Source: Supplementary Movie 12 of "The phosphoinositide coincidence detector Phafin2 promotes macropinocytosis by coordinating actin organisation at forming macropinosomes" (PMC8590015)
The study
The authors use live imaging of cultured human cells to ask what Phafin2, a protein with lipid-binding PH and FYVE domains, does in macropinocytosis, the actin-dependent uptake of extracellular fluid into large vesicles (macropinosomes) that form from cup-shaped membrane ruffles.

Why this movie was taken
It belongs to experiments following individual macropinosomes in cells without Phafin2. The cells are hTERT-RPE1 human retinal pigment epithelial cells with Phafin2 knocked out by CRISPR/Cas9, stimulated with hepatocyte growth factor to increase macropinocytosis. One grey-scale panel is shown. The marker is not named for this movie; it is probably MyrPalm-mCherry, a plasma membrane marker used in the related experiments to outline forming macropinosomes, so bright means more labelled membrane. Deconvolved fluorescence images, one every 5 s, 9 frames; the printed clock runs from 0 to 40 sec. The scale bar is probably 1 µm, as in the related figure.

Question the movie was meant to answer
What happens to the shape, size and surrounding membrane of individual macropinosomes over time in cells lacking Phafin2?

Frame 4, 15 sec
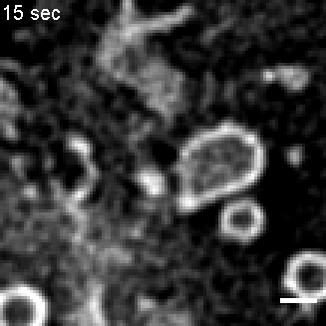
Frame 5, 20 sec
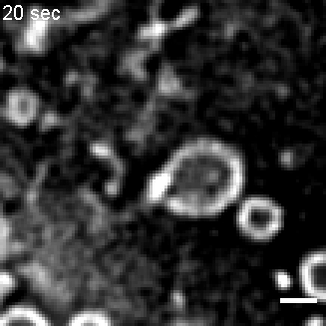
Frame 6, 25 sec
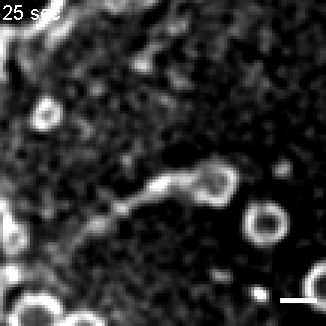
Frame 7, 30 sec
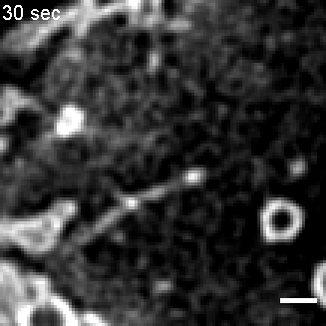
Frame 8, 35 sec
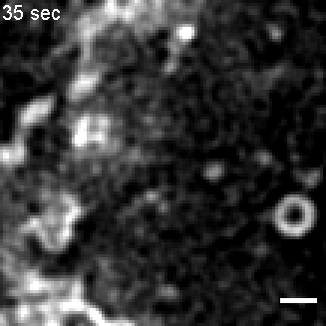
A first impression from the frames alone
The macropinosome empties from one side and collapses into a thin, beaded tubule in about 10 s. Frames: the vesicle goes from about 2.2 µm across (20 s) to about 1.3 µm with a beaded tail (25 s), then to a thread about 3.7 µm long with no lumen (30 s). The inner wall comes last toward the patch side. A neighbour keeps a sharp rim and dark lumen, so general defocus does not explain it. Knowledge: failed macropinosomes are known to fuse back with the plasma membrane. Simple fusion would be expected to flatten the vesicle into the surface, whereas here it is reeled into a long, narrow tube. Inference: fluid leaves through a distant, narrow link, or the vesicle is squeezed or pulled into a tubule. The thread is at the blur limit, so it can hold only a small part of the original wall.

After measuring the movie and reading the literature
Failed drinking vesicle collapses into a thin thread
In one cell lacking Phafin2, one two-micrometre vesicle loses its lumen within about ten seconds and leaves a thin, beaded membrane thread that then fades, an event the paper itself shows and describes.

The two tests that would prove the mechanism, a fluid or pH probe and a z-stack, do not exist for this event. What follows is one macropinosome in one Phafin2-knockout RPE1 cell.

It does collapse into a thread. The area inside its rim is steady at 2.7-2.9 µm² for 20 s, falls by 74-79% in the next 5 s, and no lumen remains at 30 s. A beaded tail of about 4.3 µm at 25 s and a thread of about 4.1 µm at 30 s lie on the same track. The thread is more continuous than all but 1 of 300 comparison paths, although 5 and then 17 of 150 such paths match its mean brightness. Its true width is unresolved, and a neighbouring vesicle stays in focus and unchanged.

The tube leaves the side that was already pointed. Between 20 and 25 s the far wall barely moves, and the tip retracts about 1 µm only afterwards. But the far wall had already shifted 0.6 µm between 15 and 20 s, while size held constant, so 'inner wall last' is true only of the final ten seconds.

The likeliest reading is a vesicle still joined, or rejoined, to the surface, which empties through a narrow neck while its membrane drains. Open neck, fluid exit, and squeezing or pulling are inferred.

Other movies narrow the claim. The second knockout collapse, in Movie 11, is as fast, but leaves a short lobed remnant, so a long thread is seen in 1 of 2. In a Phafin2-expressing cell, Movie 1, a vesicle with a thin tail survives, so a neck does not doom a vesicle. In the same cell a spindle thins, beads and fades in about 20 s, though its origin is unseen; nothing here ties threads to loss of Phafin2. Fig. S5c also shows some wild-type collapse.

None of this is new in kind. Fig. 5j shows this same event with an arrow on the tubule, and the text says that receding cups in rare cases appear to form tubules and may be still connected or reconnected. In macrophages, pre-macropinosomes that appear to collapse turn into tubules while open to the outside. Large secretory vesicles can empty through a kept pore instead of flattening, so the first reader's expectation of flattening is unsafe.

Left over are the beading and a partial order of events, in one vesicle, in one plane. A fast z-stack with a fluid dye, counting failed vesicles in wild-type and knockout cells, would show whether either is general.

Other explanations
1. Vesicle leaves the plane and the thread is a ruffle fold: about 10%. For: single plane, falling in-plane signal, some other paths as bright. Against: shrunken vesicle joined to the tail at 25 s, same track at 30 s, neighbour in focus. 2. Sealed macropinosome resolving by recycling tubules or fragmentation inside the cell: about 12%. For: beading; such tubules known. Against: 74-79% area loss in 5 s; the paper says collapse precedes 2xFYVE, but that channel is not shown here. 3. Tubule carried inward as in the Rab10 pathway: about 8%. For: similar form. Against: thread fades in place here; no Rab10 or microtubule marker, so not excluded. 4. Deconvolution, defocus or bleaching makes the collapse: under 2%. About 3% for anything else.

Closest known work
Nearest: PMC8590015 (opened in passages, with figures), same event and same reading. PMC8203412 (opened in part): RAW264 macrophage pre-macropinosomes that seem to collapse to the surface turn into Rab10 tubules and shrink, while open to FM4-64; differs in cell, marker, minutes-long course and inward microtubule-dependent movement. PMC8325962 (opened in part): same group, RPE1; a macropinosome that fails to mature and fuses again with the plasma membrane, and Phafin2/JIP4 recycling tubules; no thread collapse in the passages read. PMC10501449 (opened in part): fly secretory vesicles emptied by actomyosin through a kept pore; membrane is retained, so opposite outcome. PMC8355319: search opening only, not opened. Left as new: only the beading and the partial empty-then-retract order, in 1 event.

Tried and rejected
First ray measure of the rim: picked false inner peaks, replaced. Threshold area of the 30 s thread: at 90 or more keeps only the end bead, at 70 merges with other membrane. Membrane conservation from intensity: rejected as display-scaled and single-plane. Automatic segmentation in Movie 10 merged with ruffles, so that control is by eye. Filamin A movie: no membrane channel. pHuji Movie 13, one frame in four: no tubular collapse noticed, but sampled at 20 s it would miss a 10 s event. Movie 1 was viewed at every frame only for 0-45 s; a spindle thins, breaks into beads and fades in about 20 s, so absence in Phafin2-expressing cells is not established and knockout specificity is dropped.

